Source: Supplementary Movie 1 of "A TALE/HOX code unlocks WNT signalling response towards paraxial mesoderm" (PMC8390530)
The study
The authors ask how PBX proteins, partners of HOX transcription factors, affect the formation of pre-somitic mesoderm (PSM, the tissue that gives rise to somites). They use mouse embryos and mouse epiblast stem cells (EpiSCs) differentiated in culture, comparing wild-type cells with cells lacking Pbx1 and Pbx2.

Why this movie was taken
It follows wild-type EpiSCs during PSM differentiation; a companion movie shows the double-knockout cells. Cells grow as a monolayer on fibronectin-coated plastic. The standard protocol is about 24 h in EpiSC medium after seeding, 12 h in anterior primitive streak medium (Activin A, CHIR-99021, bFGF, PIK-90), then PSM medium (A-83-01, CHIR-99021, LDN193189, bFGF). Images are greyscale transmitted light from an IncuCyte S3, a single panel; no fluorescent marker is described. One image was taken every hour for 3 days. The frames show no clock or scale bar; many are repeats, and the paper does not say at which protocol step filming began.

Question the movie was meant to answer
How do wild-type cells behave during differentiation, including whether and how they change position?

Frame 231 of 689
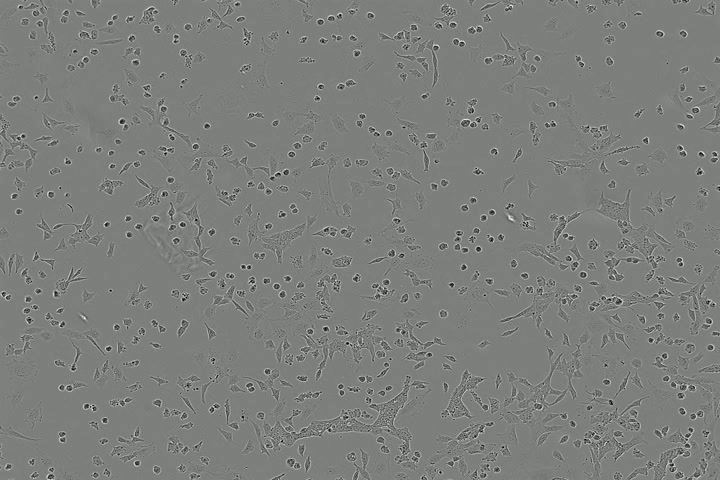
Epiblast stem cells are primed pluripotent cells resembling the post-implantation epiblast, normally held together by E-cadherin in epithelial-like colonies. The protocol imitates gastrulation: Activin, FGF and Wnt activation (CHIR-99021 inhibits GSK3) push them toward anterior primitive streak. Blocking Activin/TGF-β and BMP receptors while Wnt and FGF signalling continue then favours PSM. In embryos, this transition includes an epithelial-to-mesenchymal change, in which cells loosen junctions, grip fibronectin through integrins and migrate. The movie asks how wild-type cells do this, as the reference for cells lacking PBX1 and PBX2.

Here the culture is sparse and mixed, far from a continuous monolayer. Many cells are single and round, with little adhesive contact; others have spread into spindle or multipolar shapes, so they are already pulling on the matrix. Some remain joined in compact islands with drawn-out corners and bridges, suggesting cohesion under tension. A few very flat, faint cells may be carried-over feeders or unusually spread cells.

These cells are not fresh from seeding: many were already spread in the first image, and over about 23 hours their cover has roughly doubled, probably through division. Round cells have become more numerous, with a sudden rise of about 40% between two images some 19 hours in, when cells across the culture also drew in. A medium change is a plausible trigger, but the movie does not mark one. Some round or knobbly cells could be dividing or dying. Shape alone cannot establish mesodermal fate.

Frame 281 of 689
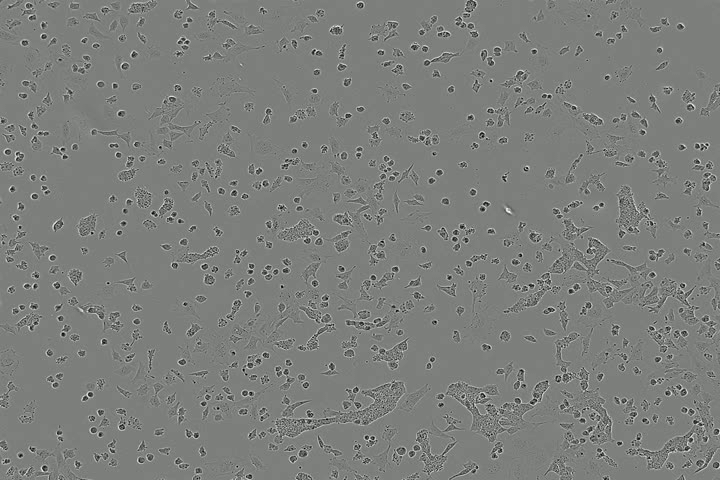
The attached cells are pulling themselves together into colonies, so cohesion is winning over spreading. Over roughly five hours, if the hourly images are evenly spaced, the pointed island on the right loses its thin bridge to a neighbour, draws in its corners and becomes a compact, smooth-edged cluster. The long island near the bottom likewise shortens and thickens, while small, tight groups appear across the sparser left side. Spindle-shaped cells become less prominent, as some are probably incorporated into groups.

Cadherin junctions probably join cells that meet, and actomyosin tension then shortens the shared border of each group. Cell division may add to the islands, but rapid change in their outlines points mainly to rearrangement.

Round single cells increase by about a fifth over the same hours, so contraction is also affecting cells outside the islands; some may be losing their grip, dividing or dying. The culture is behaving like epithelial EpiSCs rebuilding colonies, with no sign yet of mesenchymal dispersal.

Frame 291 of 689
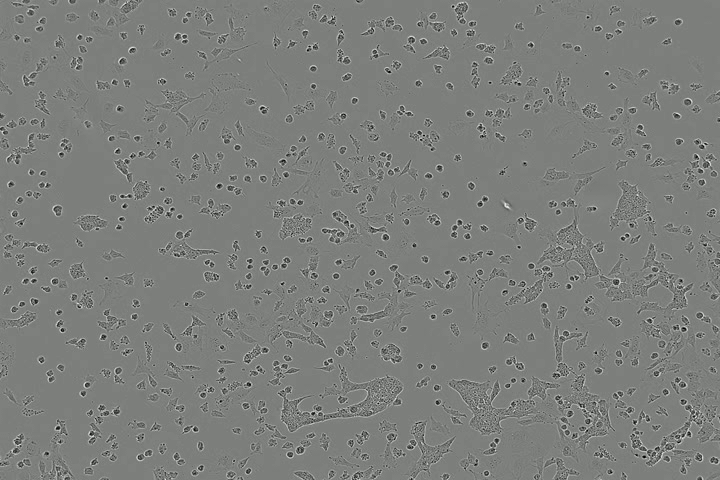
The colonies are remodelling as cohesive sheets that both pull and spread. In about one hour, the long island near the bottom bends into an almost closed loop around a bare patch: its middle thins, and an arm reaches back over the gap, probably including small neighbours that lay just above it. The smooth, concave inner edge suggests actomyosin tension shared across cell junctions and held at adhesive ends.

On the right, a two-lobed group merges into a star-shaped island, while spindle-shaped cells beside it are replaced by a more continuous patch, probably by joining it. The compact island above broadens at its base, so integrin-based spreading is balancing contraction.

Such rapid reshaping points to crawling and rearrangement rather than proliferation, although hourly images cannot trace each cell. My earlier note made compaction sound one-way; these groups instead alternate between contracting and extending. Many round cells stay separate, and no island is dispersing into mesenchymal cells.

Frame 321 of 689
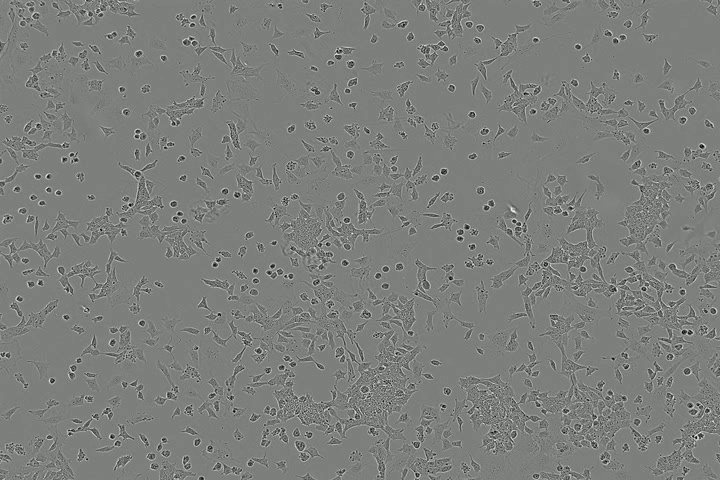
The colonies are loosening, and many cells now grip the matrix individually: spreading has overtaken the earlier cohesion. For about the first hour of this roughly three-hour interval, the islands keep their smooth, tense edges and the looped island persists. Then, between two successive images, their borders become ragged, individual cells show within them, and angular or spindle-shaped cells appear across the culture. By the end, the loop is a broad, irregular patch, and the star-shaped island on the right lies among a loose mesh of elongated cells.

Lower junctional tension with stronger integrin adhesion and protrusion would produce this. The abrupt, culture-wide onset suggests a medium change. It comes about 12 hours after the earlier sudden rounding, which matches the planned time in primitive streak medium, so the swap to PSM medium is the better guess; the PBX-deficient culture of the companion movie shows abrupt steps at the same two times, as shared handling would produce. A start of an epithelial-to-mesenchymal transition is plausible. Fresh medium alone could also promote spreading, and shape does not prove fate.

Round cells fall by about a quarter in that one step; many probably spread, though some may have washed away, so my suspicion that they were mostly dying was too pessimistic.

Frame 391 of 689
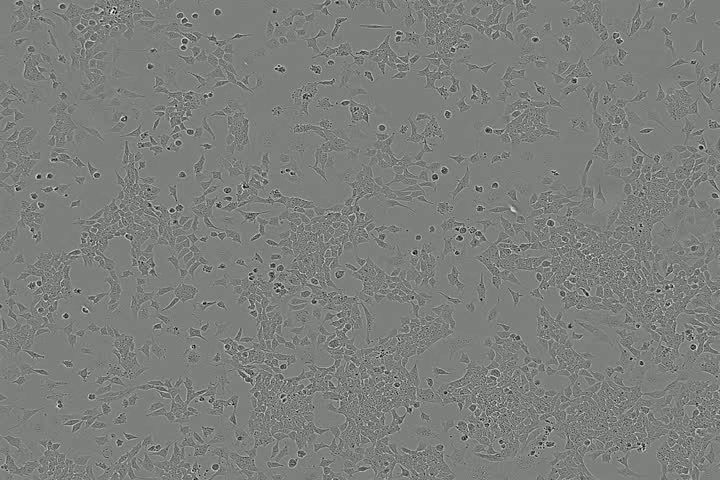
The cells are now building a connected, flattened cell layer, combining individual spreading with contact between neighbours. Over about seven hours, the loose mesh on the right fills in first, as angular cells close the spaces between strands. The broad patches below it then extend toward it, and by the end polygonal cells tile most of that region, where bare matrix has fallen by about half. The gaps narrow throughout, and the clearest flattening and merging come in the last two hours or so. Integrin-driven spreading on fibronectin, with neighbours keeping their junctions, would explain this. Division probably adds cells, since cover rises everywhere, and round cells fall by about a third, so some of those that had rounded up probably respread.

The cells are clearly motile, but the large patches expand roughly in place and one isolated spindle cell on the right barely moves, so there is no shared direction of migration apparent at their borders. My idea of a starting epithelial-to-mesenchymal transition is weakened: cells loosened but did not scatter. A partial transition remains possible, as does plain growth.

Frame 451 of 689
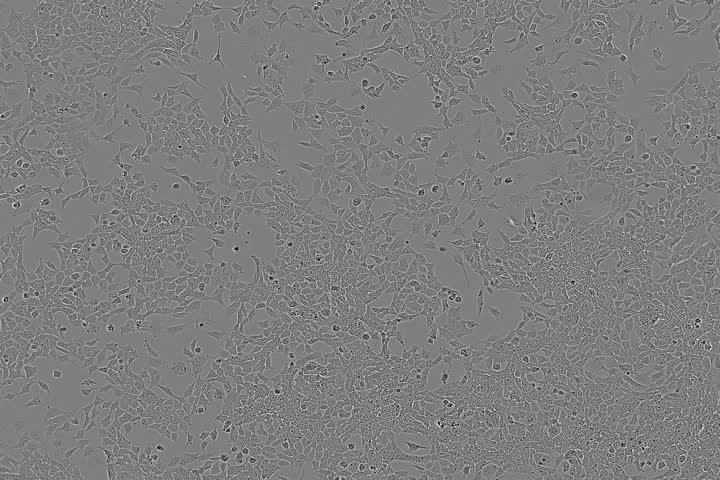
The separate patches are fusing into one nearly continuous sheet on the lower right, through local gap closure and probably division. Over roughly six hours, cells on both sides of the gap between the two large patches there advance toward each other. Narrow tongues of angular cells bridge it by midway, and by the end small, close-packed cells fill most of it. Lamellipodial crawling into free space, with cadherin contacts keeping neighbours together, would explain this. Cells also become denser in the sparse left and upper-left areas, so proliferation probably contributes, beyond simple flattening.

A few very flat, pale cells remain as windows within the closing gap while smaller cells pack around them, which supports my early idea of a distinct, perhaps feeder-like, type.

Cells advance from opposite sides, one isolated spindle cell beside the sheet stays nearly in place, and open areas persist near the top. Motility therefore still looks local, without a common direction, and growing crowding gives no evidence of mesenchymal dispersal.

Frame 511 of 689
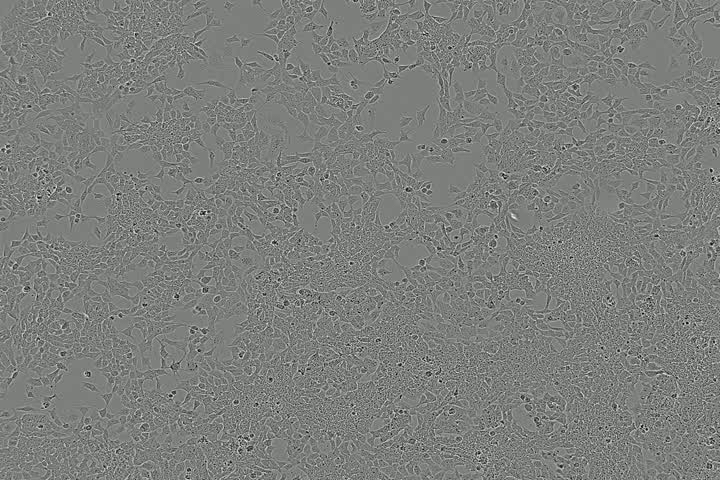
The cells are now crowding into a tighter sheet, and packing within it has become uneven. Over roughly six hours, the gap that held the isolated spindle cell is invaded from its borders and mostly filled by about four hours, leaving only small windows. That cell can no longer be distinguished; it has probably joined the sheet or moved. Just beyond this gap, the polygonal cells give way to a fine-textured, dense focus that emerges midway and widens, with individual outlines becoming hard to resolve.

Proliferation probably supplies much of the crowding, but local convergence or cells narrowing and growing taller could also raise density, because open spaces near the top persist, change outline and are not simply filled. Cohesion therefore seems to hold cells together even where free matrix is available. Dark, granular clusters on the sheet may be dying cells shed from crowded areas.

Cells still advance into gaps from several sides. This local clustering shows that they rearrange, without a shared direction, and does not identify their fate.

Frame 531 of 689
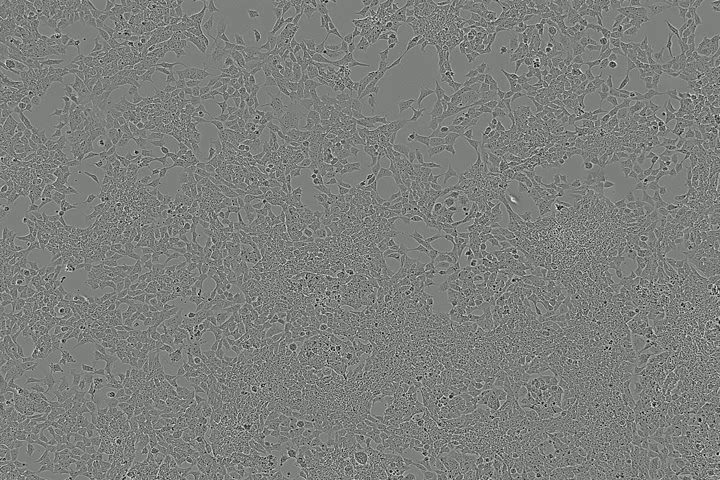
The sheet is tightening and filling in at once: over about two hours, cells pull together in dense areas while others spread into free matrix. The dense focus on the right becomes finer-grained and more clearly bounded. A gap beside its upper edge and another on its far side begin to widen in the first hour; the larger loss comes in the second, when several smooth, concave spaces open along the edge and bare matrix there about doubles overall. Loss of cover next to a condensing area suggests that cells are drawn inward by actomyosin tension across their junctions, so my emphasis on proliferation needs tempering here, since two hours allows few divisions.

Elsewhere, cells cover much of the open area at the lower left, and a small window low in the sheet closes. Close packing also extends through the lower centre, where division probably contributes. The large gap near the top persists but changes outline.

Cells thus move inward around the focus and outward into gaps, so migration looks local and cohesive; this condensation alone cannot show PSM fate.

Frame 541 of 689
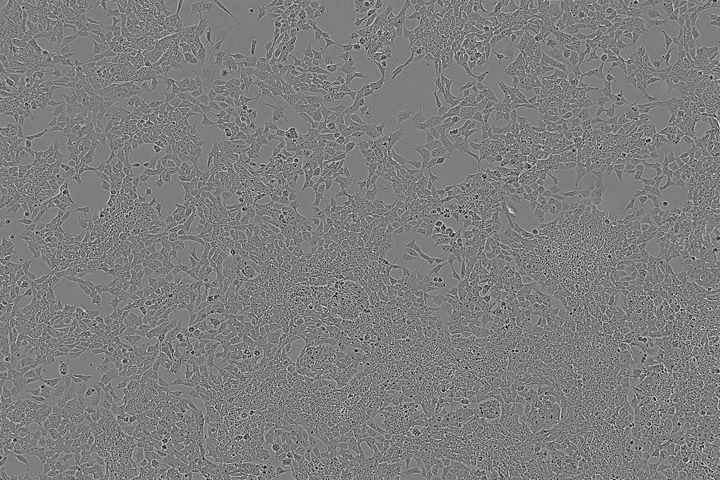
The sheet is being remodelled by competing pull and spread: cells bunch together on the left while cells at the gap edges on the right both advance and withdraw, all within about one hour. On the left, rounded, smooth-edged spaces open or enlarge beside a group that becomes more tightly packed. Cells there are probably drawn together by actomyosin tension through their junctions, because loss of cover on this timescale is hard to explain by proliferation. Cell loss could contribute.

On the right, angular cells send pointed processes into the gaps above the dense focus and separate them into pockets, but the pocket nearest the focus widens behind a concave border, so bare matrix there does not shrink. Farther up, cells do cover some open matrix. The fine-grained packing of the focus spreads farther into the sheet, and a window at its flank nearly closes. Contraction around this focus therefore continues alongside local protrusion. A few round, dark cells beside it may be dividing or dying.

Cells still move as connected groups, with no shared direction or dispersal.

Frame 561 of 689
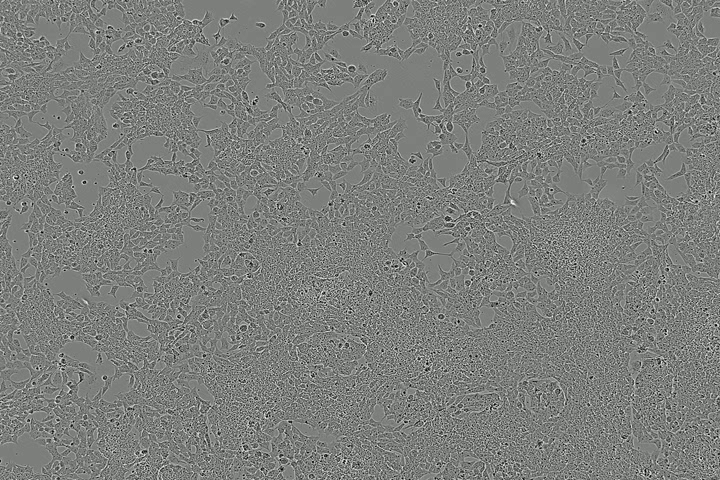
The sheet is condensing over a broader area, while cells at its margins are still pulled into strands. Over about two hours, fine-grained packing spreads through the centre of the sheet, erasing most of its polygonal outlines, and links up with the dense focus on the right. That focus was therefore not a lone centre of contraction, as I had implied. So few divisions fit into two hours that cells probably narrow, grow taller or crowd over one another, although a taller layer partly out of focus would also look grainier.

In the sparser left and upper regions, bare spaces open and join behind smooth, concave borders, which fits shared junctional tension. In the persisting central gap, multipolar cells stretch processes across free matrix and change shape within an hour, yet do not close it. The cluster of round, dark cells beside this gap thins out, probably dying cells detaching.

Rearrangement is fast but remains collective and without a common direction.

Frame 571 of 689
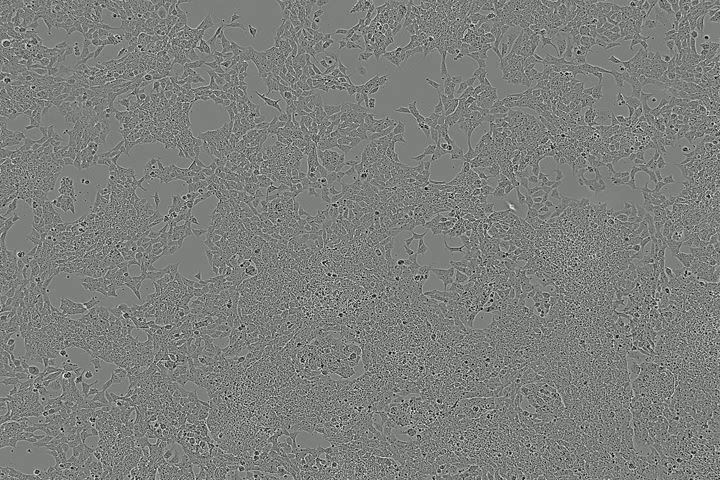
The sheet stays under tension and keeps tearing and reconnecting locally, within about one hour. In the left half, an irregular opening inside a packed group, with cells still reaching into it, widens into a round, smooth-edged hole. Near the top, the long tongue of cells reaching into the large gap breaks into a small separate cluster, and bare space appears behind it. Low in the sheet, a narrow space opens into a clear window. Actomyosin contraction pulling cells back through their junctions probably explains all three, since none needs division, although weakened adhesion to fibronectin could help.

In the central gap, the multipolar cells exchange their long bridges for shorter, curved links, leaving its middle emptier. Integrin contacts must therefore turn over quickly there, and exploratory protrusion does not yet become closure.

Fine-grained packing persists through the lower sheet, but it is uneven. Enclosed islands of larger, well-outlined cells change shape, and one pulls away from its neighbours, opening a slit at its margin. Dark, round cells, probably dying, appear beside a small window. Cells still retract and advance in different places, without a shared direction.

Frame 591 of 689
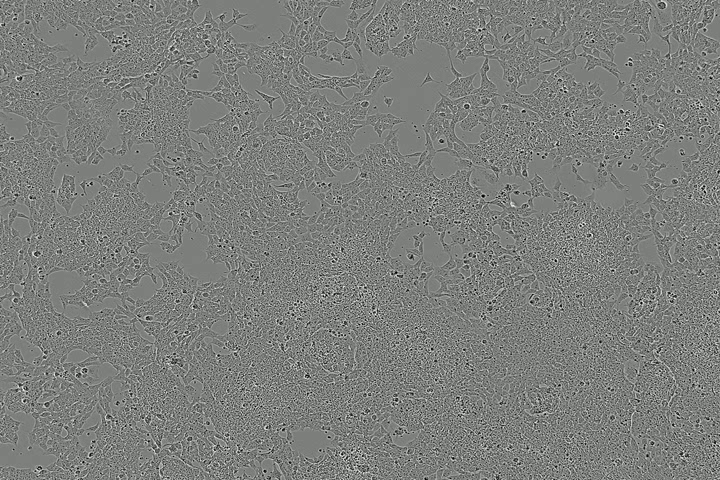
The cells are sealing some tears in the lower and central sheet while tension opens others. Over about two hours, the slit beside the enclosed island of larger cells narrows to a thin seam, which remains as a curved line along that flank. The island loses some of its distinct outline as fine-grained packing takes over, so the pull-away I described was a brief retraction rather than lasting separation. The small window to its right also closes, but the broader window near the bottom roughly doubles.

The central gap contracts and becomes rounder, and its multipolar cells shorten their processes or join the margin, leaving a few isolated cells. Cells at the rim probably close it by crawling, helped by shared actomyosin tension, while division adds crowding.

Elsewhere, tension still opens space: matrix is bared at the right flank of the dense focus, and one angular cell remains alone in the large upper gap. Dark, round cells become more numerous, most clearly at the upper right, probably dying or dividing. Movement remains local and cohesive, without a common direction.

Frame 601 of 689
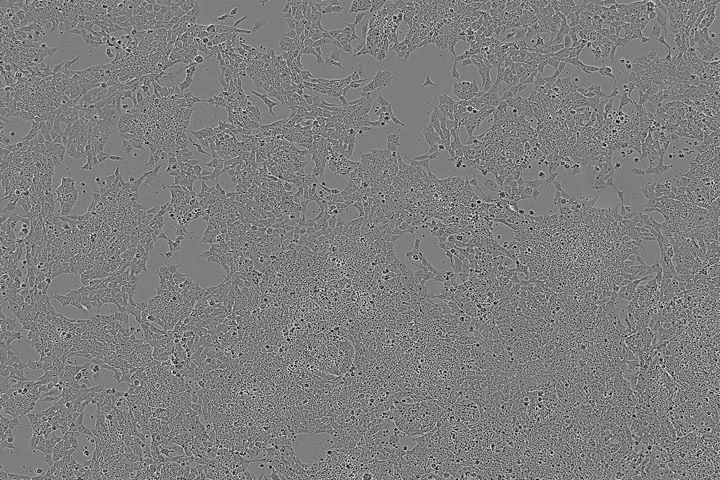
The cells are now packing more uniformly across the sheet, and its internal boundaries are dissolving within about one hour. The enclosed island of larger cells blends into its surroundings except for a curved seam along one flank, and the long seam at the lower right breaks up, although the window at its end persists, smaller and less sharply edged. Neighbouring groups are probably joining their junctions, and cells narrow or pile up, because one hour allows little division. A slight change of focus in a thickening layer could also soften these outlines.

Smooth-edged spaces still change in the upper half: one hole above the sheet's centre shrinks while another opens beside it. Around the bare area above the dense focus, some cells withdraw and others link into a strand across it, so its pockets change shape without a clear net loss of cover. More round, dark bodies lie in these gaps and on the sheet, probably cells dying or being shed. Closure of the central gap has stalled, with a multipolar cell still stretched inside it, so the shrinkage I noted was not a steady march to closure. The lone angular cell in the upper gap stays put, though its matrix is free. Local tension and rearrangement, rather than directed migration, still dominate.

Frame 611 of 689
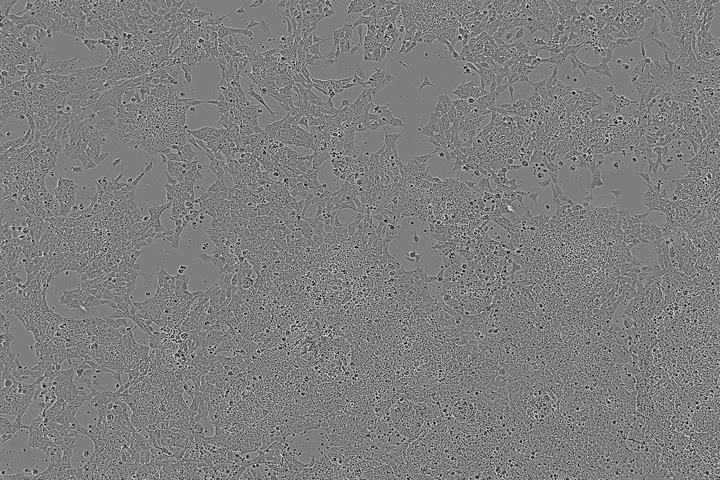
The sheet is polarising into a continuous, crowded lower part and a strained, perforated upper and left part, and cells at the edge are losing their bridges. Within about one hour, the multipolar cell in the central gap gives up its broad attachments, leaving two small, compact bodies with only short or thin processes. They could be two separated cells, daughters of a division, or one cell plus debris. Failing integrin adhesion or strong contraction would explain the retraction, so this cell was not bridging the gap towards closure.

On the left, bare spaces widen and spindle cells stand more exposed. At the upper right, cells withdraw around two gaps and leave isolated angular cells, showing that tension is still clearing matrix there. Below, the curved seam of the former island fades to a trace and the small window near the bottom nearly closes, so junctions are probably joining across it.

The lone angular cell in the upper gap still barely moves. A few cells are left isolated by retraction, which is not evidence of mesenchymal dispersal.

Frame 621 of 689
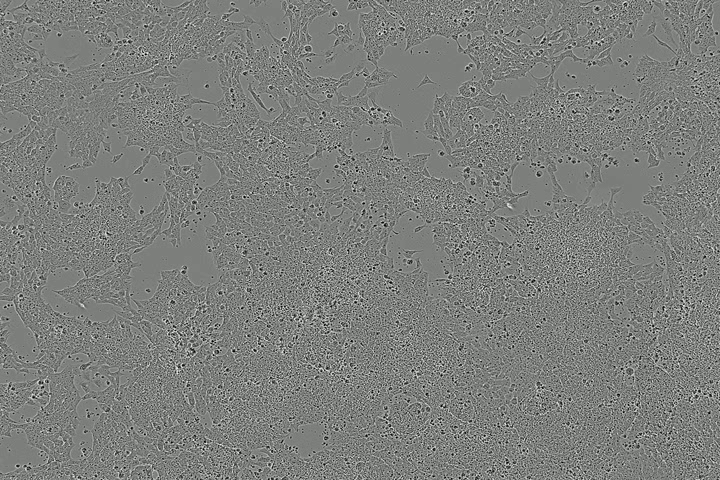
The cells close one small hole but lose cover around the larger gaps, so tension gains slightly overall within about one hour. In the central gap, the two compact bodies give way to a small spindle cell and a thin, flattened cell beside round remnants. If these are the same cells, the earlier rounding was probably a reversible loss of grip, or division followed by respreading, rather than failing adhesion as I suggested.

Angular cells almost fill the round hole just left of this gap, probably by crawling from its margin, since one hour is too short for division to do it. In the bay on the far left, tongues of cells stretch and link across part of it, but other borders withdraw and it gains bare matrix. The hole flanking the dense focus stays open, and a smaller one above it breaks through into the neighbouring gap.

At the upper right, bridging cells withdraw and the gaps widen, and a small island on the left rounds up, as expected from contraction. The broad window near the bottom remains open; the one that had closed was a smaller neighbour. Round, dark bodies keep accumulating over the sheet, probably dying or shed cells. The lone angular cell stays put, and movement still has no shared direction.

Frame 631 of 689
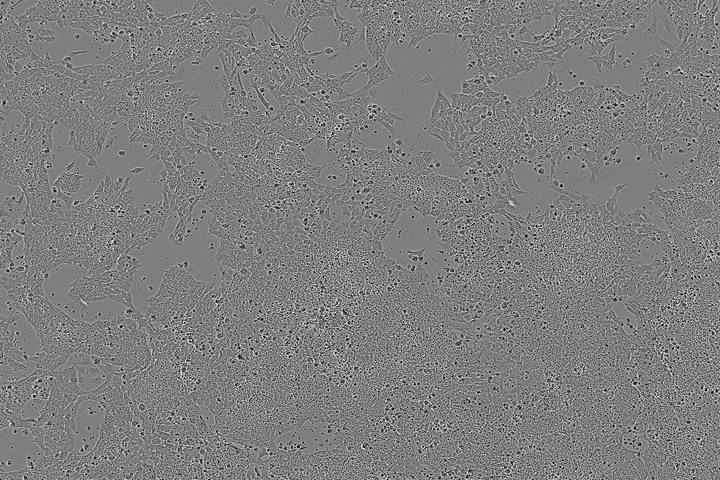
The cells keep consolidating the crowded lower sheet while tension breaks their links across open matrix, all within about one hour. In the lower sheet, the last ring-like groups of outlined cells blend into fine-grained packing, and granular cells or debris partly cover the window near the bottom. Junction remodelling and crowding probably dominate here, although thickening beyond focus could also hide outlines.

Above the dense focus, the cell bridges part and their ends draw back, joining neighbouring spaces into one wider gap. A pointed tongue on the left also shortens, and a slit opens at the focus's right flank, as actomyosin contraction outpacing integrin grip would produce.

In the central gap, the spindle cell disappears, having joined the rim or detached, and one small spread cell remains beside rounded bodies. The respreading I described there therefore led to no closure. The small left island becomes angular again, so its rounding was temporary. The lone upper cell still stays put, and movement remains local, without a common direction.

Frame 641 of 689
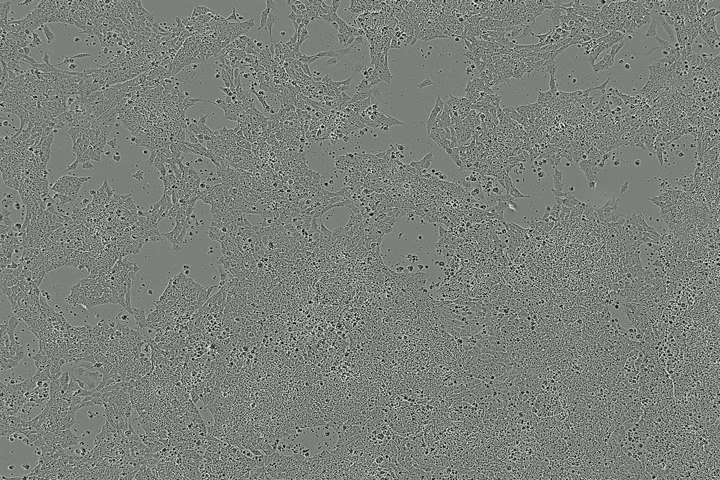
Within about one hour, the cells seal small openings in the crowded sheet while contraction keeps larger spaces open. The hole flanking the dense focus fills, and the window between that focus and the central gap nearly closes, probably through local crawling and junction remodelling. The narrow slit lower on the focus's flank persists.

In the central gap, the last small spread cell is no longer recognisable, and several round, granular bodies lie there instead. It may have lost its grip and rounded up, died or joined the rim; division is less likely given the many fragments. The gap's border becomes smoother, and a neighbouring hole rounds out and enlarges, which fits actomyosin tension shared along their margins. Farther up, cells withdraw so that a side pocket opens more broadly into the large upper gap.

On the left, the small island appears to touch the sheet again and a spindle cell in the bay becomes star-shaped, so contact and adhesion there remain reversible. The lone upper cell stays put. Movement remains local, without a common direction.

